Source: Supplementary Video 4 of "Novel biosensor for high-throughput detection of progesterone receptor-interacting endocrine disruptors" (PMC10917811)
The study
The authors built a mouse hepatoma cell line (Hepa1 Tet-off) expressing a GFP-tagged chimeric receptor, GFP-GR-PR: the N-terminal part of the human glucocorticoid receptor fused to the ligand-binding domain of the progesterone receptor (PR). They measure GFP in nucleus and cytoplasm to test whether the cells can report PR-binding chemicals.

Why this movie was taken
To follow the receptor in living cells treated with 100 nM RU-486 (mifepristone), a known PR antagonist. Companion movies use progesterone or vehicle. The cells also express a red nuclear marker, mCherry-NF1, but this version shows only GFP-GR-PR (green). Single panel, many cells. The legend gives images every 10 min for 2 h in total; the file has 72 frames, so the time per frame is unsure. The moment of drug addition is not stated. No scale bar is shown.

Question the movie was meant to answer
Does RU-486 affect where GFP-GR-PR is found within the cells over time, and if so, to what extent?

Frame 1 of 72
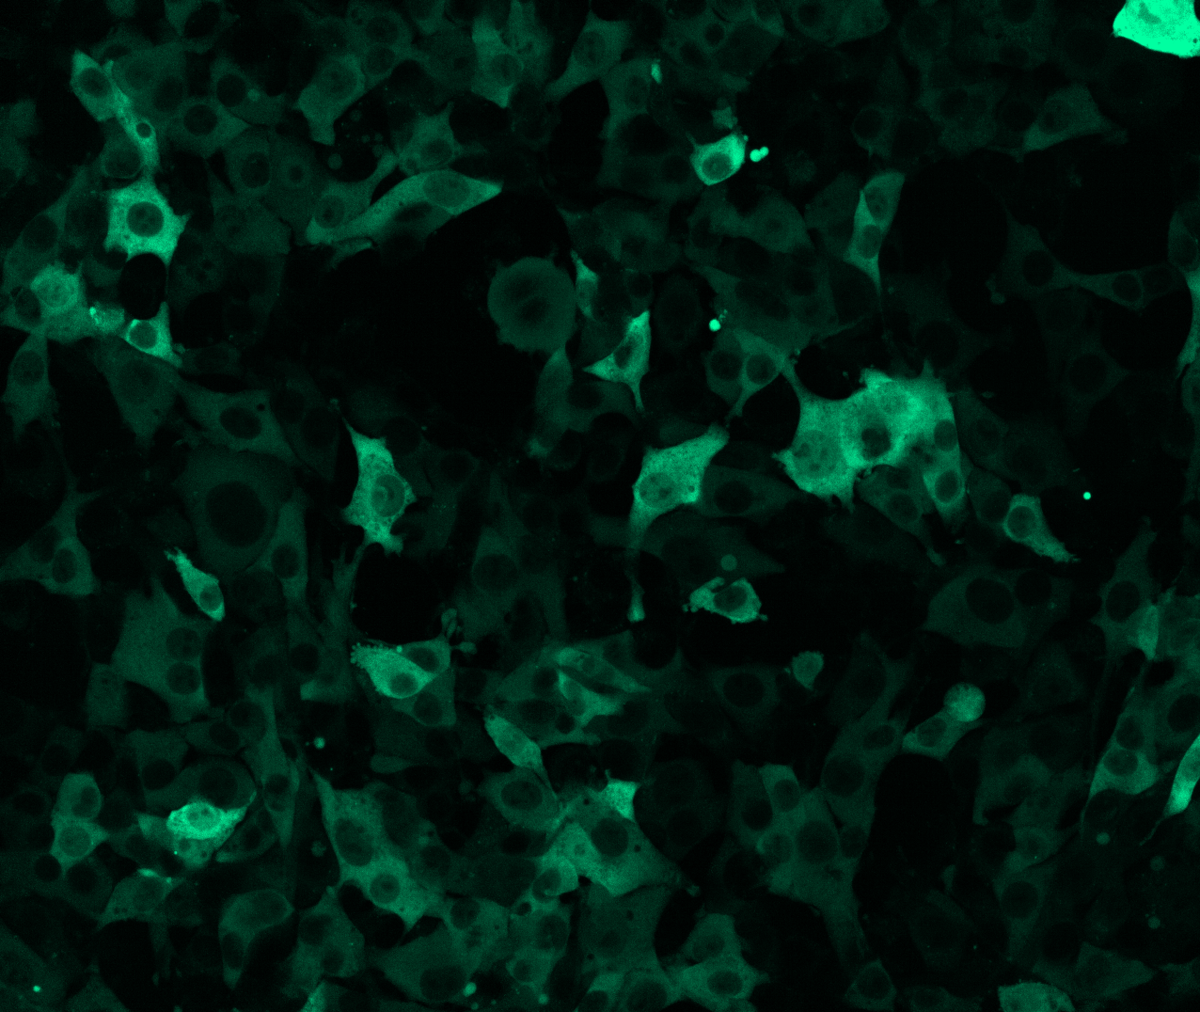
These hepatoma cells are holding most of their GFP-GR-PR in the cytoplasm, as expected of a receptor that has not yet responded to ligand. In related steroid receptors, Hsp90-based chaperone complexes keep the ligand-binding domain ready for hormone, and binding changes its shape and favours import through nuclear pores. Here the PR domain should sense the ligand while the GR part, which carries the DNA-binding region in GR-based chimeras of this kind, should supply the mostly cytoplasmic resting state; native PR is largely nuclear even without hormone. RU-486 blocks PR's transcriptional output, yet it binds PR tightly, so the test is whether an antagonist can still drive translocation.

In most cells the nucleus is a dark oval within brighter cytoplasm: the median nuclear signal is only about 0.6 of the cytoplasmic one, the same start as in the vehicle and progesterone companion movies. Exclusion is incomplete: about one cell in ten, often a strong expresser, has as much receptor inside the nucleus, with darker spots, probably nucleoli. That may reflect basal shuttling, or chaperones outnumbered by receptor. Expression varies widely between neighbours, so each cell's nuclear-to-cytoplasmic ratio is more informative than its brightness. One large rounded cell holds two side-by-side receptor-poor nuclei, which mCherry-NF1 outlines in the companion recording of this field; it is a binucleate interphase cell, not a mitosis. The time of drug addition is unstated, but this distribution matches an untreated baseline.

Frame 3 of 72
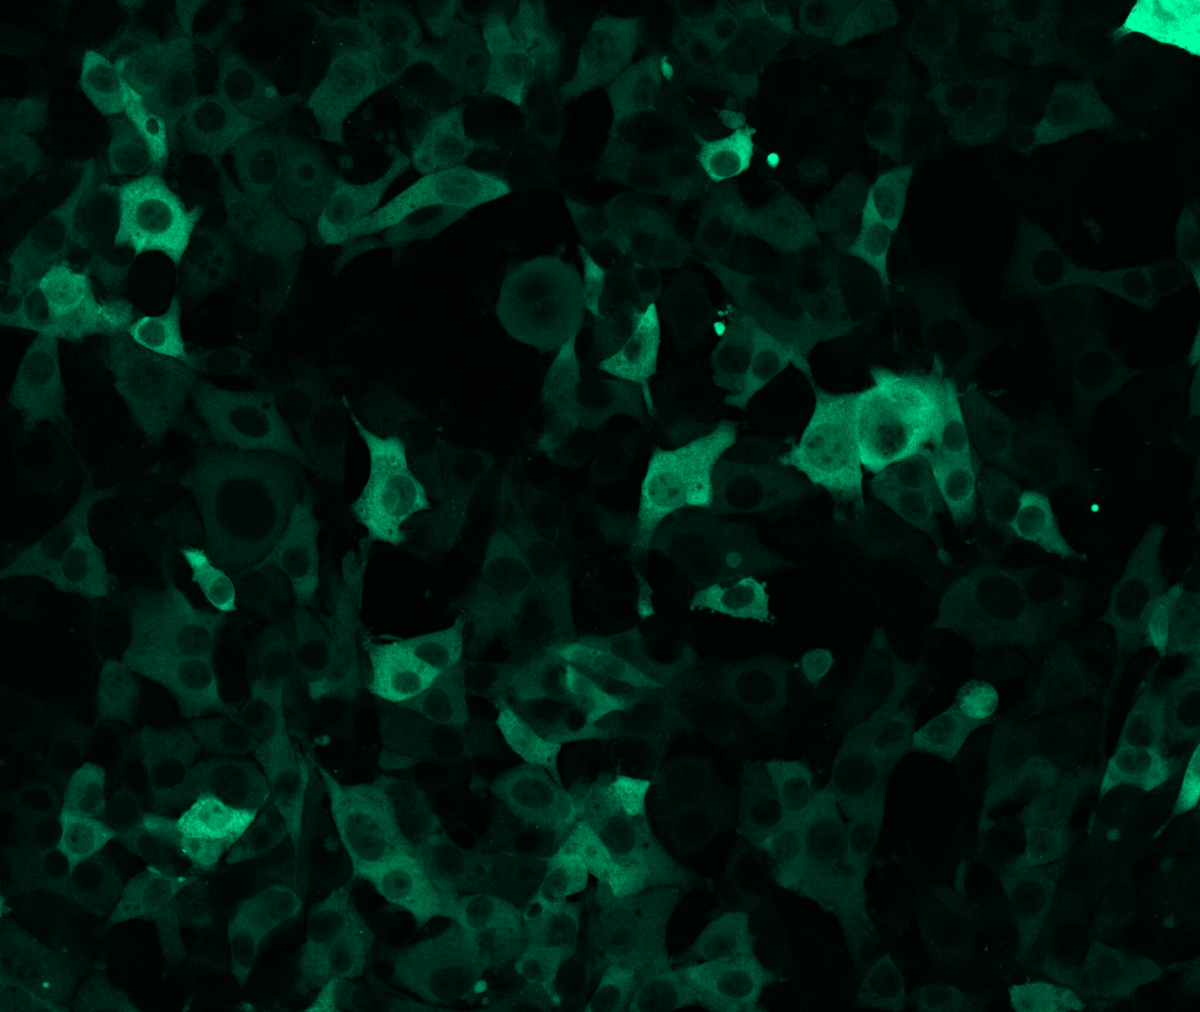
GFP-GR-PR is still held mainly in the cytoplasm, with no consistent shift into nuclei across the population: the median nuclear-to-cytoplasmic ratio stays near 0.6. Most nuclei, in dim and bright cells alike, stay darker than the cytoplasm around them, and the strong expressers that already had nuclear receptor look much as before. Either RU-486 has not yet engaged enough receptor or import is still too small to see; with the time of drug addition unknown, this is not evidence that the antagonist fails. One very bright cell shows less contrast between nucleus and cytoplasm, but it also changes shape, so a change in focal plane could explain this.

The cells are otherwise active. A bright cell bordering a cell-free gap loses its knobbly, bleb-like margin by the next frame and then keeps a smoother edge, probably through actomyosin-driven retraction, while its nucleus remains comparatively dark. The large rounded cell stays round and keeps receptor out of both of its nuclei.

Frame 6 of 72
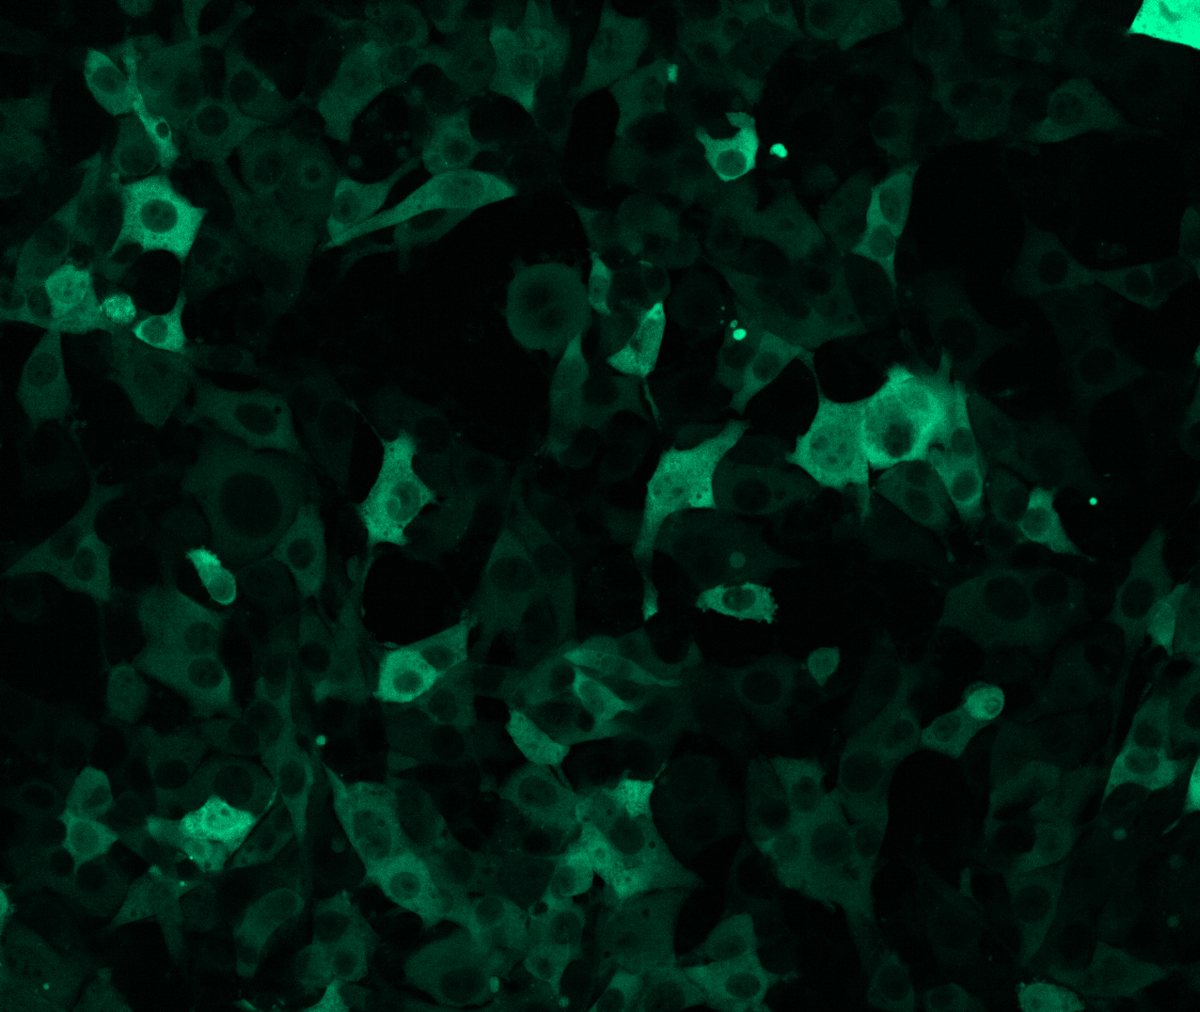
GFP-GR-PR remains mainly cytoplasmic, so the population still shows no clear import response to RU-486. Nuclei stay darker than the surrounding cytoplasm in dim and bright cells alike. The boundary looks slightly softer in a strong expresser or two, and the median nuclear-to-cytoplasmic ratio moves only from about 0.59 to 0.62, too little to call translocation. Import, if it has begun, is too small to see by eye.

The clearer changes are in cell shape. Beside a cell-free gap, a bright cell draws its spread margin inward and becomes compact around its nucleus. Its cytoplasm brightens while the nucleus stays dark, probably because the cell body thickens as cortical actomyosin contracts, not because it makes more receptor. Between two bright cells near the culture's left side, a small, bumpy, rounded body sharpens into view. mCherry-NF1 in the companion recording marks a dense clump at the same place, so it is probably a rounded cell with condensed chromatin, possibly dying, that moves into the focal plane. The large rounded cell keeps both its nuclei receptor-poor.

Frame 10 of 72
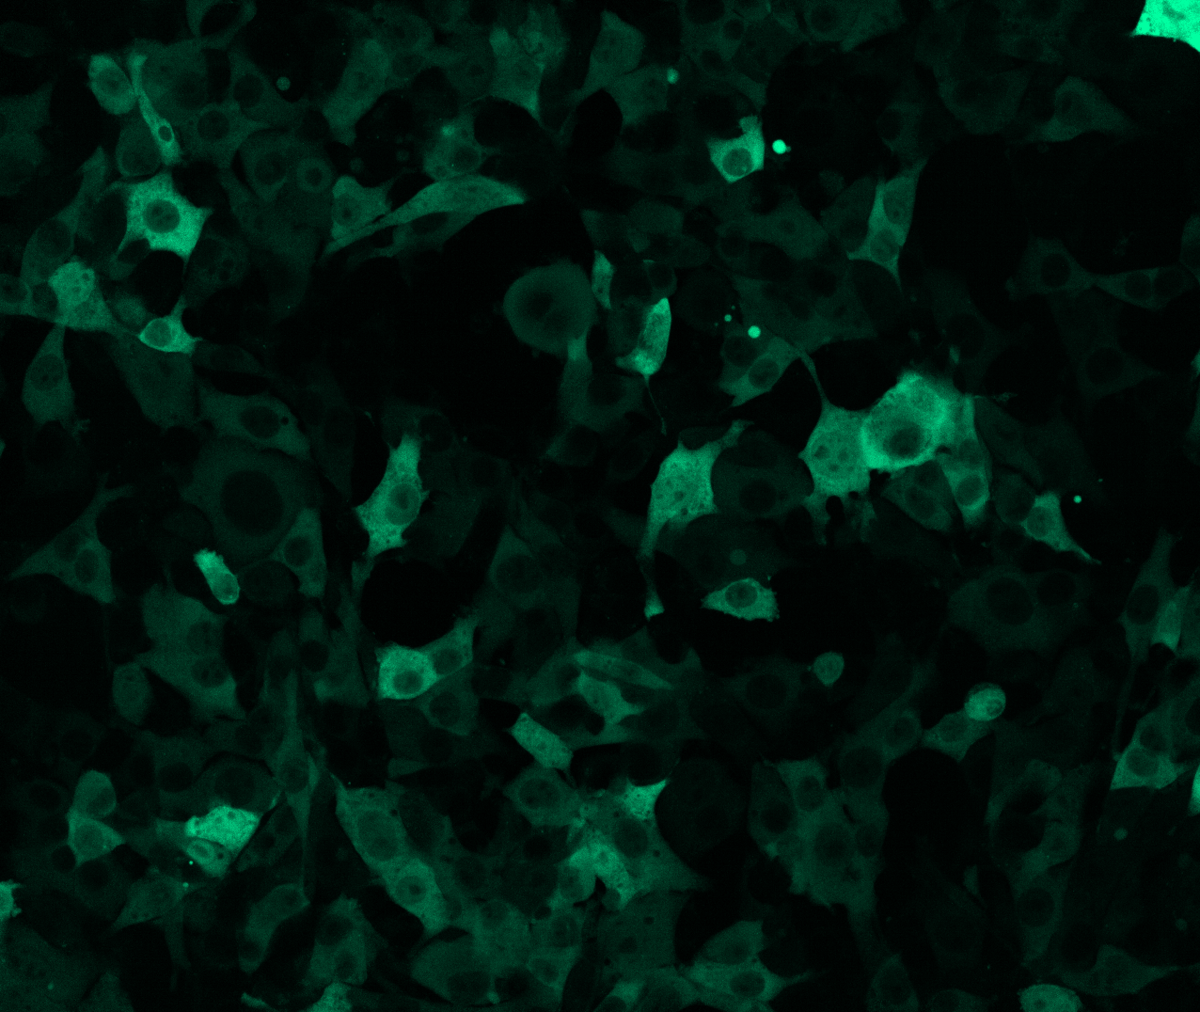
GFP-GR-PR still sits mainly in the cytoplasm, but nuclear exclusion is just starting to loosen. The median nuclear-to-cytoplasmic ratio edges up from about 0.62 to 0.67, while it stays near 0.60 in the vehicle companion movie, so a small import response to RU-486 is probably under way below what the eye picks out. Moderate and weak expressers keep clearly darker nuclei. In the left-hand cell of the bright central cluster, the nucleus is nearly as bright as the cytoplasm, with dark, probably nucleolar spots; it began less excluded than most and gains only slightly.

The cells keep remodelling their edges. That same cell pulls back its lower margin, leaving ragged finger-like strands with gaps between them, while a thin process still links it to a neighbour above. These strands are probably retraction fibres held by remaining adhesions. The compact cell beside the gap loses some of its knobs and stays contracted around a dark nucleus. The small bumpy body between the two bright cells fades to a trace within a few frames, probably because it moves out of focus, since nuclear marker persists there. The large rounded cell still excludes receptor from both nuclei.

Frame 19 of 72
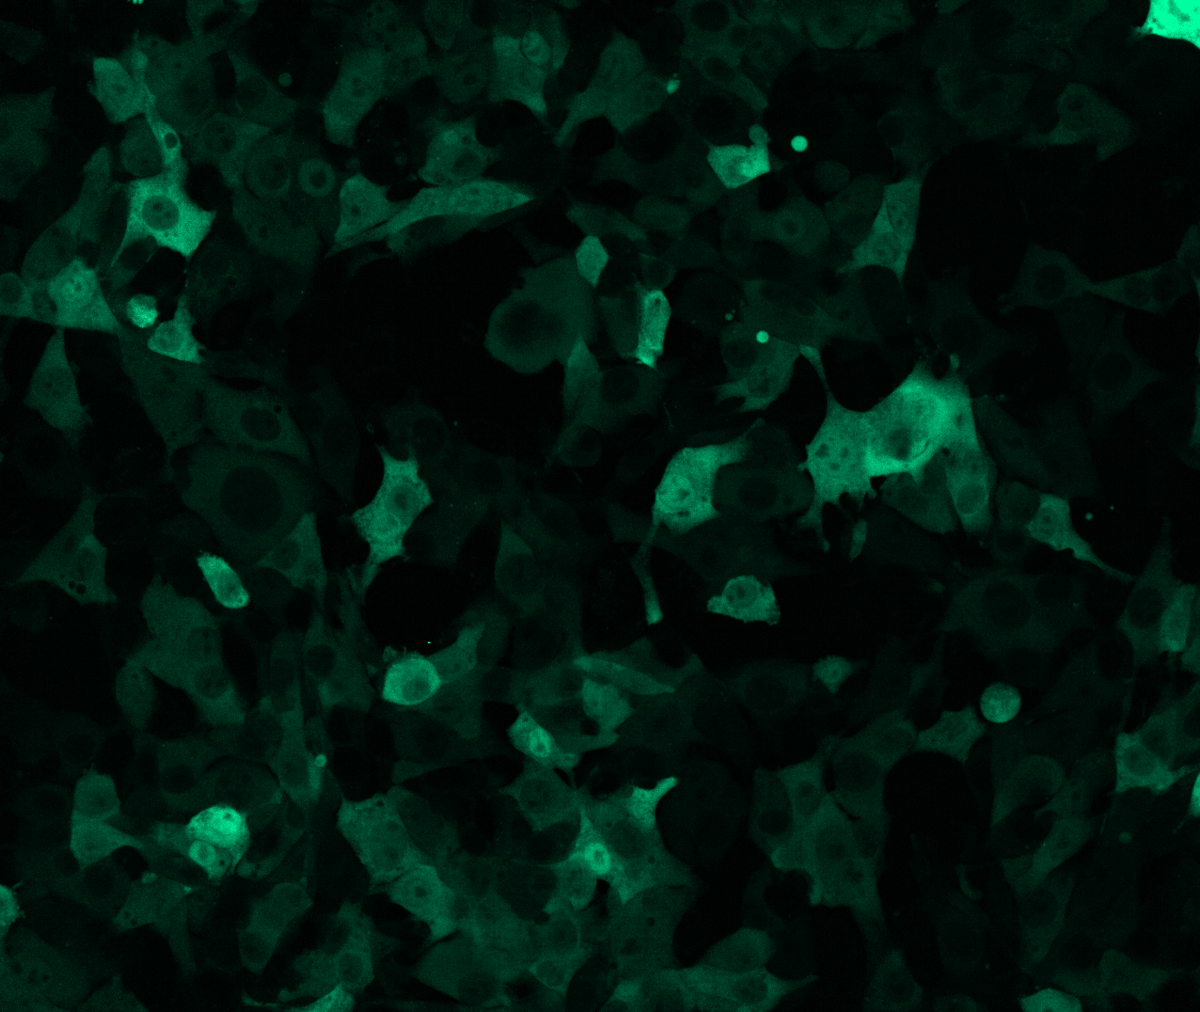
GFP-GR-PR is losing its nuclear exclusion across most of the population, a plausible sign that RU-486 is promoting import. The median nuclear-to-cytoplasmic ratio climbs from about 0.67 to 0.79, four in five tracked cells rise, and vehicle-treated cells in the companion movie stay near 0.60. Nuclei now match or pass the cytoplasm in the left-hand cell of the bright central cluster, its left neighbour and the cells up and right of the cluster, where darker, probably nucleolar spots stand out. The isolated cell in the gap below approaches evenness. In the cluster's right-hand cell and the compact cell beside the mid-left gap, nuclei fill in only partly. The response is graded: about half the cells are still below 0.8, and the one with a very large nucleus has moved only from about 0.4 to 0.5. Shape or focus changes could explain individual cells, but not a rise shared by so many. Slow ligand engagement, or limited import relative to export, could produce this gradual shift.

Several cells round up meanwhile, one with marginal blebs; the receptor signal cannot separate detachment from early death. The large rounded cell spreads out while its two nuclei come to overlap, so they look like one dim area; both still exclude receptor.

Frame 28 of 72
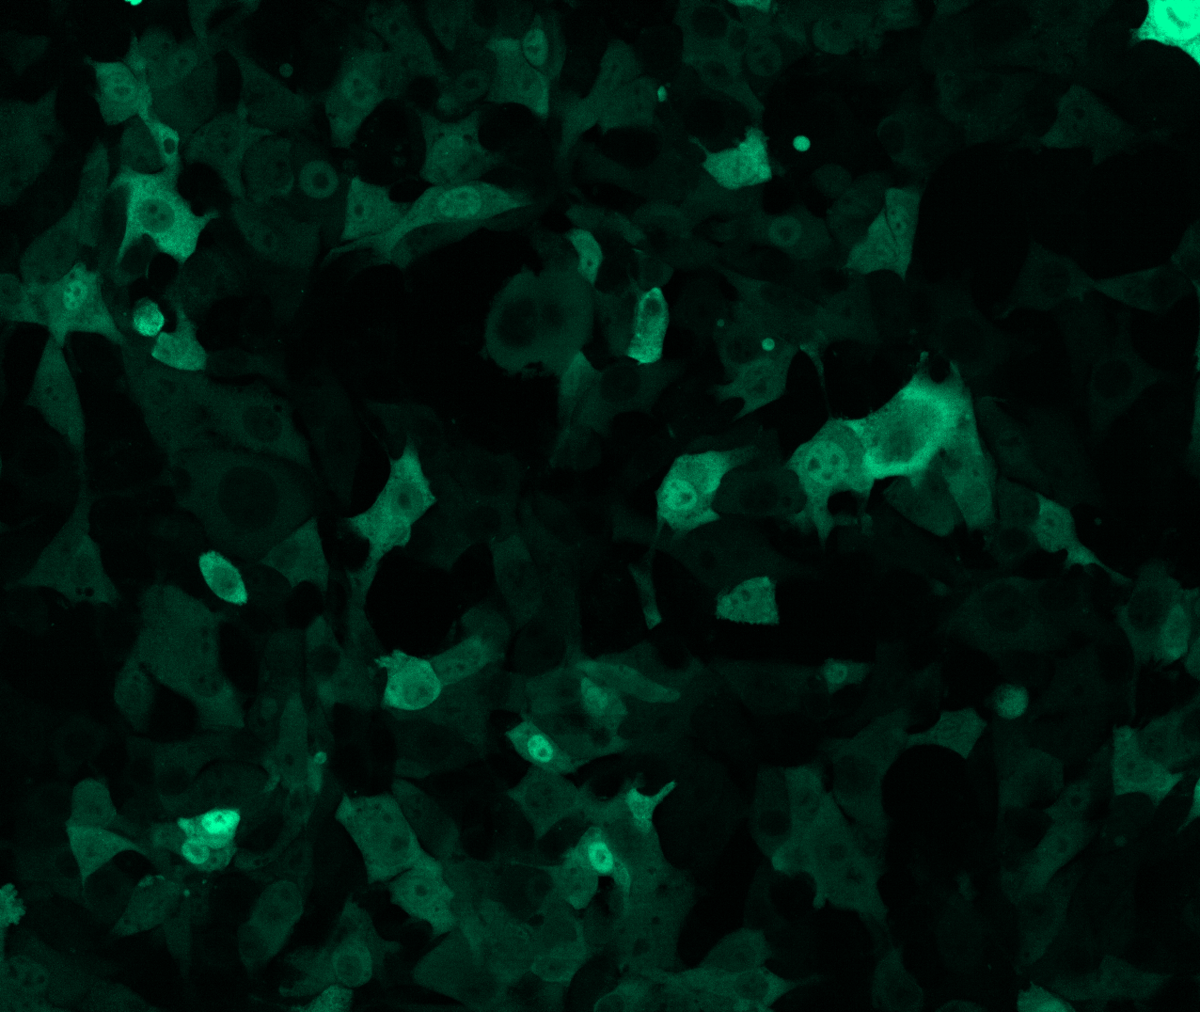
GFP-GR-PR is now being concentrated in the nuclei of a subset of cells, clear evidence of import under an antagonist of PR transcription. In the left-hand cell of the bright central cluster, its left neighbour, the elongated cell above the large gap and several compact lower cells, nuclei are brighter than the cytoplasm, with dark, probably nucleolar, spots. The rise is steady and broad: the median nuclear-to-cytoplasmic ratio goes from about 0.8 to 0.9 and nearly four in ten cells now exceed 1, as expected if import slowly outpaces export, perhaps with DNA binding retaining receptor. Cytoplasmic receptor remains substantial, and about a third of cells still clearly exclude it, including the one with the very large nucleus, although its ratio too is creeping up toward 0.6.

The cluster's right-hand cell stalls, its nucleus holding at about 0.6 of the surrounding cytoplasm, so neighbours differ in pace. The large spread cell again shows its two dim nuclei separately as they slide apart. Both keep sharp outlines in the nuclear marker and still exclude receptor, so this is a binucleate cell whose nuclei are lagging, with no division involved.

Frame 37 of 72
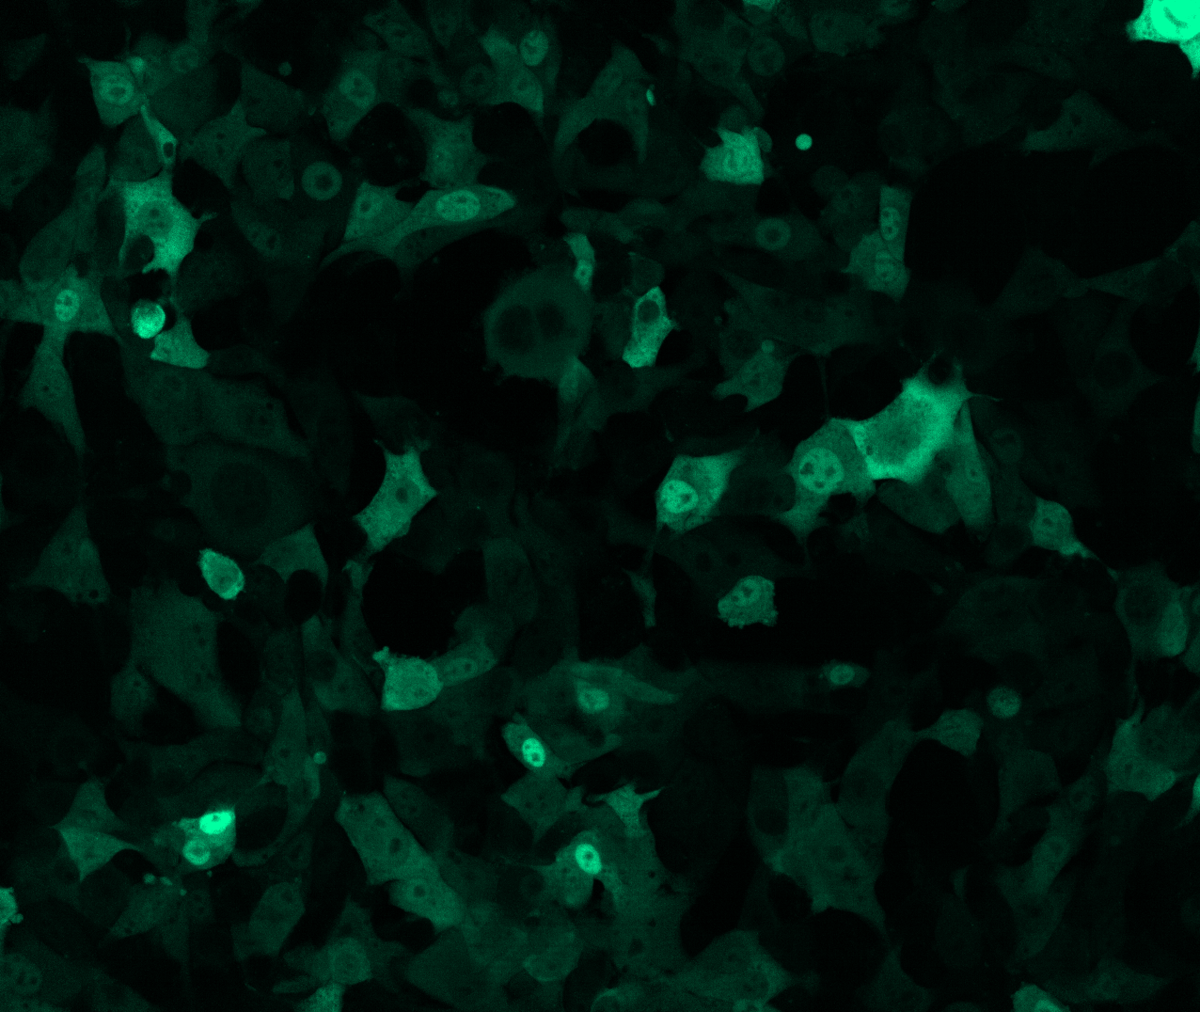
GFP-GR-PR continues to build up in nuclei, and the typical cell now crosses from exclusion to enrichment: the median nuclear-to-cytoplasmic ratio passes 1, reaching about 1.07, and just over half the cells exceed it. RU-486 therefore appears to support sustained import. In the left-hand cell of the bright central cluster and its left neighbour, the nuclei stand out more clearly from the cytoplasm. The isolated cell in the gap below goes from nearly even signal to a recognisable brighter nucleus with dark, probably nucleolar patches. The small cell beneath that gap shows a clearer nucleus too. Because these changes develop gradually and together, continued import with nuclear retention fits better than a passing focus shift.

Much receptor stays cytoplasmic. The cell with the very large nucleus is still below evenness but keeps rising, from about 0.6 to 0.7, so it is slow rather than unresponsive. One elongated bright cell right of the large spread cell runs the other way and ends with a darker nucleus, perhaps because its tall cytoplasm, which had overlain the nucleus, spreads aside. The large spread cell keeps receptor out of both its nuclei.

